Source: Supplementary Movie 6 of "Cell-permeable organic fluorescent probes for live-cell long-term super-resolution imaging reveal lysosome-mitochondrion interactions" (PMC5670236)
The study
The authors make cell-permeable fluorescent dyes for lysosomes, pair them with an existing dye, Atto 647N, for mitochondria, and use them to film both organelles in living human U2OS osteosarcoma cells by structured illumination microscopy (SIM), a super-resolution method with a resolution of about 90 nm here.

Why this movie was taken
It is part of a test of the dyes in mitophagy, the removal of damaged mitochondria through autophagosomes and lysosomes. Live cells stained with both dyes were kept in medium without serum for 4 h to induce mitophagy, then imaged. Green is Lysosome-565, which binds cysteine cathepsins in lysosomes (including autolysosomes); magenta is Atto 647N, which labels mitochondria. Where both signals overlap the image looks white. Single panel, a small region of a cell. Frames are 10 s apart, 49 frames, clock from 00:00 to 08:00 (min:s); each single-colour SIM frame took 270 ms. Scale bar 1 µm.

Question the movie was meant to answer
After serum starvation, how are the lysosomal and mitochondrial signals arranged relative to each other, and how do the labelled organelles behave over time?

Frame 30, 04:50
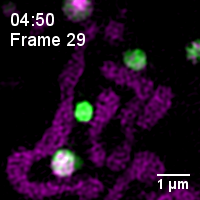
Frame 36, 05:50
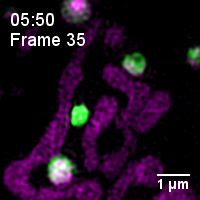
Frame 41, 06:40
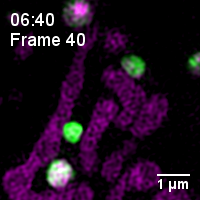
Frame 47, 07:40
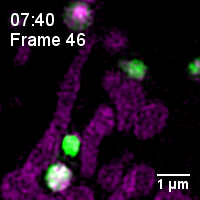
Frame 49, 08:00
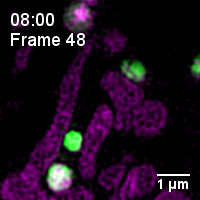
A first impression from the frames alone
A lysosome carrying mitochondrial signal becomes bilobed, with both signals in the new lobe, possibly splitting its cargo. Frames: this lysosome is round or slightly oval for most of the movie, becomes pointed at 07:30, extends a dim projection at 07:40 and has a partly separated rounded lobe at 08:00. By my earlier notes the main body shrinks while total cathepsin signal does not rise, which argues against a second vesicle arriving. Both cathepsin and Atto 647N appear in the lobe. In several frames between about 05:00 and 06:50 its stronger cathepsin signal already sits on the side away from the later lobe, so its contents may be polarised beforehand; this is tentative. Established: lysosomes re-form from autolysosomes by tubules or buds, usually after cargo is degraded. A lobe that takes mitochondrial signal with it would fit division of a residual-cargo compartment better than production of a clean proto-lysosome. The event is cut off by the movie's end.

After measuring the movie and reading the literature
A digesting lysosome turns two-lobed, ending unresolved
In the last half minute of the movie, one small lysosome carrying mitochondrial dye shows a smaller second lobe holding both dyes, but the movie stops before showing whether it splits, is a docked neighbour sliding out, or rounds up again.

Not testable here: whether the two lobes share a membrane, and whether they separate. There is no membrane marker or depth series, and the movie ends. What follows rests on one lysosome and one event, with scission in 0 of 1.

The lysosome is the authors' No. 10. It is near round for over seven minutes (aspect 1.04-1.23, frames 3-45), then elongated and cleft (1.29-1.42, frames 46-49). Disc fits set frames 47-49 apart on protrusion, and frames 48-49 on fit error; frame 46 is not distinct. The shape is seen in both separately acquired channels. The first reader's observation stands, with a correction: the lobe is furthest at 07:50 and closer again at 08:00.

The lobe holds Atto 647N. Its core red/green ratio is 0.48-0.78, against 0.27-0.34 in bright green lysosome No. 8 and 0.19-0.33 in a green-only projection on No. 9. A cruder mask did not separate the two projections clearly. The lobe has 33-58% of the main body's cathepsin and 56-102% of its Atto signal, but the same side already had a raised ratio earlier (0.43-0.69), so no sorting during lobe formation is shown.

Green falls about 6-7% and the main disc narrows a little. This speaks against a new arrival, though weakly: No. 9 gained about 11% with no arrival seen. It cannot exclude a vesicle already docked, and a dim cap of changing angle was there long before. I put one compartment changing shape at about 50%, a docked neighbour at about 30%, and completed division at about 20%.

No. 9 is the warning case: a dim projection in frames 24-37, stalk-like at frame 34, later almost gone. Two of three numbered lysosomes show a projection; none divides. Elsewhere, lysosomes do divide in 2 of 5 movies, both green only and not described as starved; no mixed-dye lysosome was seen to divide in sampled frames of the three dual-colour movies.

The paper prints the bilobed shape in Fig. 4c at 8 min without marking it, and calls these lysosomes similar to normal ones. Its table lists 61 time points against 49 in the movie, so the end of this event may exist. The nearest known result is the paper's own lysosome fission; SIM fission and bud-and-tubule reformation after starvation are also known. What remains new is small: both dyes in the lobe of one starved lysosome.

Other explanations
1. A small vesicle already docked and overlapping, then sliding sideways: about 30%. For: a dim cap of changing angle is present long before; signal conservation does not exclude it, since it would have been counted all along, and its exit would also make the main disc look smaller. Against: no bright overlap zone is seen before; the cap side is dimmer. 
2. Transient bulge that re-rounds: about 30%, a sub-outcome of the 50% above. For: No. 9 shows a dim projection in frames 24-37, stalk-like at frame 34 (aspect 1.19), afterwards only a faint remnant and no separate vesicle; and frame 49 is closer than frame 48. Against: No. 10's lobe is relatively brighter and contains both dyes. 
3. A vesicle newly arriving: about 10%. Against: green falls about 6-7%, though depth change could hide a gain. 
4. SIM artefact from motion or depth as sole cause: about 10%. For: the authors attribute hexagonal texture in Fig. 1g to motion between angles; pixel correlation of the two dyes in the lobe core is only 0.02 in frame 47 and 0.33 in frames 48-49, so fine texture cannot be trusted. Against: same side in four frames, in two separately acquired channels. 
5. Lobe red is crosstalk or spill from the mitochondrion: low for frames 47-49, not excluded for part of frame 46 (0.48 against 0.34). Against it: both controls. For it: a cruder rim mask gave 0.46-0.58 for No. 9's projection in frames 28-33, overlapping the 0.47-0.68 of No. 10 away from mitochondria; that mask included blurred rim of the red-rich body, so I weigh it less.

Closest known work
Nearest: PMC5670236 (source, opened): same cells, dye and microscope; completed lysosome fission in green only. Left as new here: only that the lobe of a starved, mixed-dye lysosome holds both dyes, in one event without scission. 
PMC7254985 (passages opened): SIM of lysosomal kiss-and-run, fusion and fission in HeLa, mitophagy shown separately; no cargo-bearing division in those passages. 
PMC6697732 (passages opened): starvation autolysosomes, after cargo degradation, reform lysosomes through clathrin buds, tubules and scission of LAMP1-positive proto-lysosomes. Same condition; a broad lobe with Atto signal differs from a thin tubule, but no membrane marker is available here. 
PMC10472865 (passages opened): SIM of acidic mitochondria; the passages returned concern mitochondrial fission, not division of the mitolysosome. 
Not opened, search results only: PMC8610251, PMC8965020 and PMC7722883.

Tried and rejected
Crosstalk as the whole source of lobe red: rejected for frames 47-49 by two controls, while a cruder rim mask did not separate No. 9 from No. 10 clearly and was set aside because it took in blurred rim. Repeated frames: none. Signal gain: none, but No. 9's own rise of about 11% shows that totals drift. Two-disc fits before frame 47 often hit the radius limit and are not evidence of an early lobe. Lasting polarisation of contents: the dim side turns and is interrupted in frames 36-37. A claim that the dye ratio changes as the lobe forms: not kept, since earlier values on that side overlap. Literature searches for division of mitochondria-bearing lysosomes returned no match; they cover titles and abstracts of open papers only.

